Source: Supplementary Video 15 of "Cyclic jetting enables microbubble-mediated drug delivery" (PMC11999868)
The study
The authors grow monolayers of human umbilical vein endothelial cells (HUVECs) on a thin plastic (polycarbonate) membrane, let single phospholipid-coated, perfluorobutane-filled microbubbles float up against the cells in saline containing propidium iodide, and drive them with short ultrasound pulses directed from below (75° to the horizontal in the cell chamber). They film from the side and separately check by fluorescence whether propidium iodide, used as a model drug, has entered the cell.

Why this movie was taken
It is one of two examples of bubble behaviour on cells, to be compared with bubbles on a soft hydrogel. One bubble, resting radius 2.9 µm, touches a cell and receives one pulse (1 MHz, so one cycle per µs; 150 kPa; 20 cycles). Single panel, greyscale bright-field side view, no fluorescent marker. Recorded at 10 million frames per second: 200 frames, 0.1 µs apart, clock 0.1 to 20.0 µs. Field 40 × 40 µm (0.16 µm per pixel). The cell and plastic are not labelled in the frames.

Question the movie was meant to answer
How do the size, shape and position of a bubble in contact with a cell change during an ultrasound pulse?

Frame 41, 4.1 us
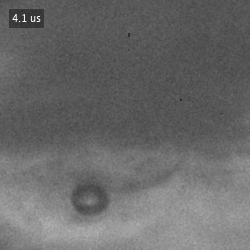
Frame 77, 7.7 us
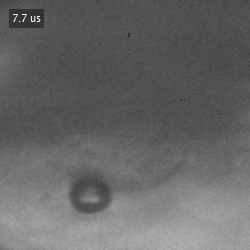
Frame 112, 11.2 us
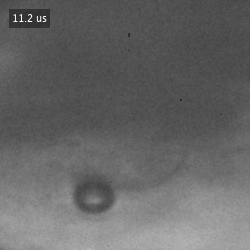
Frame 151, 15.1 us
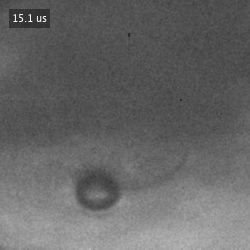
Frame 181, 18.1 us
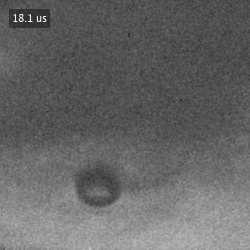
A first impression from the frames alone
The bubble switches abruptly from one-cycle repetition to a two-cycle shape rhythm. Seen: up to about 10.2 us each collapse resembles the last and the bubble stays broadly rounded. At 10.3 us it shrinks to a small lobed body, and from then on successive collapses differ: caved in on the saline side at 11.4 us, stretched or displaced away from the cell in the next, and so on to the end. In the kymograph the change in collapse shape takes about one cycle. Known: a parametric surface instability above an amplitude threshold typically responds at half the drive frequency. Inference: the cell would then receive its strongest directed load every second microsecond, so membrane opening might track this threshold rather than pressure or bubble expansion alone. The drive should be constant here, so the delayed onset probably reflects slow growth of a shape mode or a coat that has weakened over earlier cycles.

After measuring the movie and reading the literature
Bubble shape starts flipping every second cycle
Halfway through the ultrasound pulse this bubble's collapses begin to alternate between two opposite shapes, a half-frequency surface instability that the source paper already reports and illustrates for this very bubble.

First, what could not be shown. The cause was not tested here: there is no pressure sweep, and the cell-side wall is too faint for a full mode decomposition. The biological inference, a strongest load on the cell every second microsecond that decides membrane opening, runs into counter-examples.

The observation itself is real in this one bubble. Just after collapse its saline-facing side is flat or caved in at 11.4, 13.4 and 15.4 µs and bulges at 12.4, 14.4 and 16.4 µs. At two neighbouring phases the wall's cycle-to-cycle step reverses 9 of 9 times from 9 µs, with mean steps of 1.3-1.8 µm against about 0.1 µm earlier. Three other phases give 7 of 9, near the chance rate. After correcting for bubble position, frames two cycles apart match better than frames one cycle apart in 8 of 9 late cycles, with one tie, and in 0 of 4 earlier cycles. Without correction one late cycle goes the other way, and the early half of that test is no evidence because empty saline behaves the same.

'Abrupt' is fair only within limits. The half-frequency motion stands clear of background from about 10 µs and reaches about 1 µm by 10.5 µs, but the two-cycle window cannot separate a jump from growth over two or three cycles. The bubble already had small bumps at frames 54 and 64.

Among other cell movies, Video 16 alternates in 7 of 9 cycles and weakly driven Video 1 in 0 of 9. Videos 2 and 3 do so in only 1 and 2 of 9, although the paper shows both bubbles jetting with dye uptake. So 2 of 4 jetting bubbles alternate, and uptake does not require detectable alternation. That counts against the reader's idea that uptake tracks this rhythm.

The proposed mechanism is the paper's own: a half-frequency Faraday instability above a threshold amplitude, with the lowest mode sending jets in alternating directions. The caption of this video says so, and Extended Data Fig. 5a shows this bubble doing it, with uptake. Breathing-mode period doubling is the main rival. Maximum width also reverses 7 of 9 times, which is near chance, so I cannot exclude some contribution.

The assumed constant drive is wrong as far as the paper shows: the envelope plotted for another bubble rises to 12 µs, and expansion here climbs from 0.4 to 1.8 µm. A rising drive can explain the delay without a weakened coat; this is inference. What remains, a lag between expansion and alternation in one bubble, is slight.

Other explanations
1. Period doubling of the breathing motion, shape secondary: about 6%. For: maximum width also changes in alternating sense 7 of 9 times, in steps up to 0.8 µm; this corrects my first reading that it did not alternate. Against: 7 of 9 is close to the random rate, breaks in order occur, and breathing alone does not invert shape. Minimum radius is not resolved at 0.1 µs. PMC7803687 warns the two can be mistaken.

2. l = 2 admixture: likely some. Width at matched phase reverses 6-7 of 9 times, no better than chance, while the edge reverses 9 of 9; l = 1 is favoured, l = 2 not excluded.

3. Weakened coat causing the delay: possible contributor, about 15%; no coat signal in the movie, and not needed.

4. Camera aliasing: under 2%; about 10 frames per cycle with at most a frame of drift does not give sustained alternate inversion.

5. Wall or gradient jets alone: under 5% for this bubble, since they would point one way each cycle. They do fit Videos 2 and 3.

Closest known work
PMC11999868 (source; opened): same bubble, same alternation, mechanism and link to uptake. What is left as new is at most the lag between expansion and alternation in one bubble.

PMC13594964 (opened): 24 kHz, 78-98 µm bubbles, shape modes near f/2 reversing every acoustic period; larger bubbles, no cell.

PMC7803687 (opened): coated-bubble radial period 2, shape modes neglected; cites Versluis 2010 and a 2008 contrast-bubble paper on nonspherical oscillation (neither opened).

Abstract only: PMC13028647 (surface modes, 16.6 kHz), PMC6863384 (repeated jetting at 200 kHz).

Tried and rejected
First segmentation gave empty masks. The second included a diffraction halo; its areas and height/width ratios were dropped. A threshold-width radius gave 5.28 µm at rest, rejected for steepest-gradient edges: 2.72 µm against the stated 2.9. Early whole-image similarity was dropped as evidence because empty saline behaves the same. Post-collapse widths did not alternate beyond chance. My first statement that maximum radius does not alternate was too strong and is corrected under rivals.

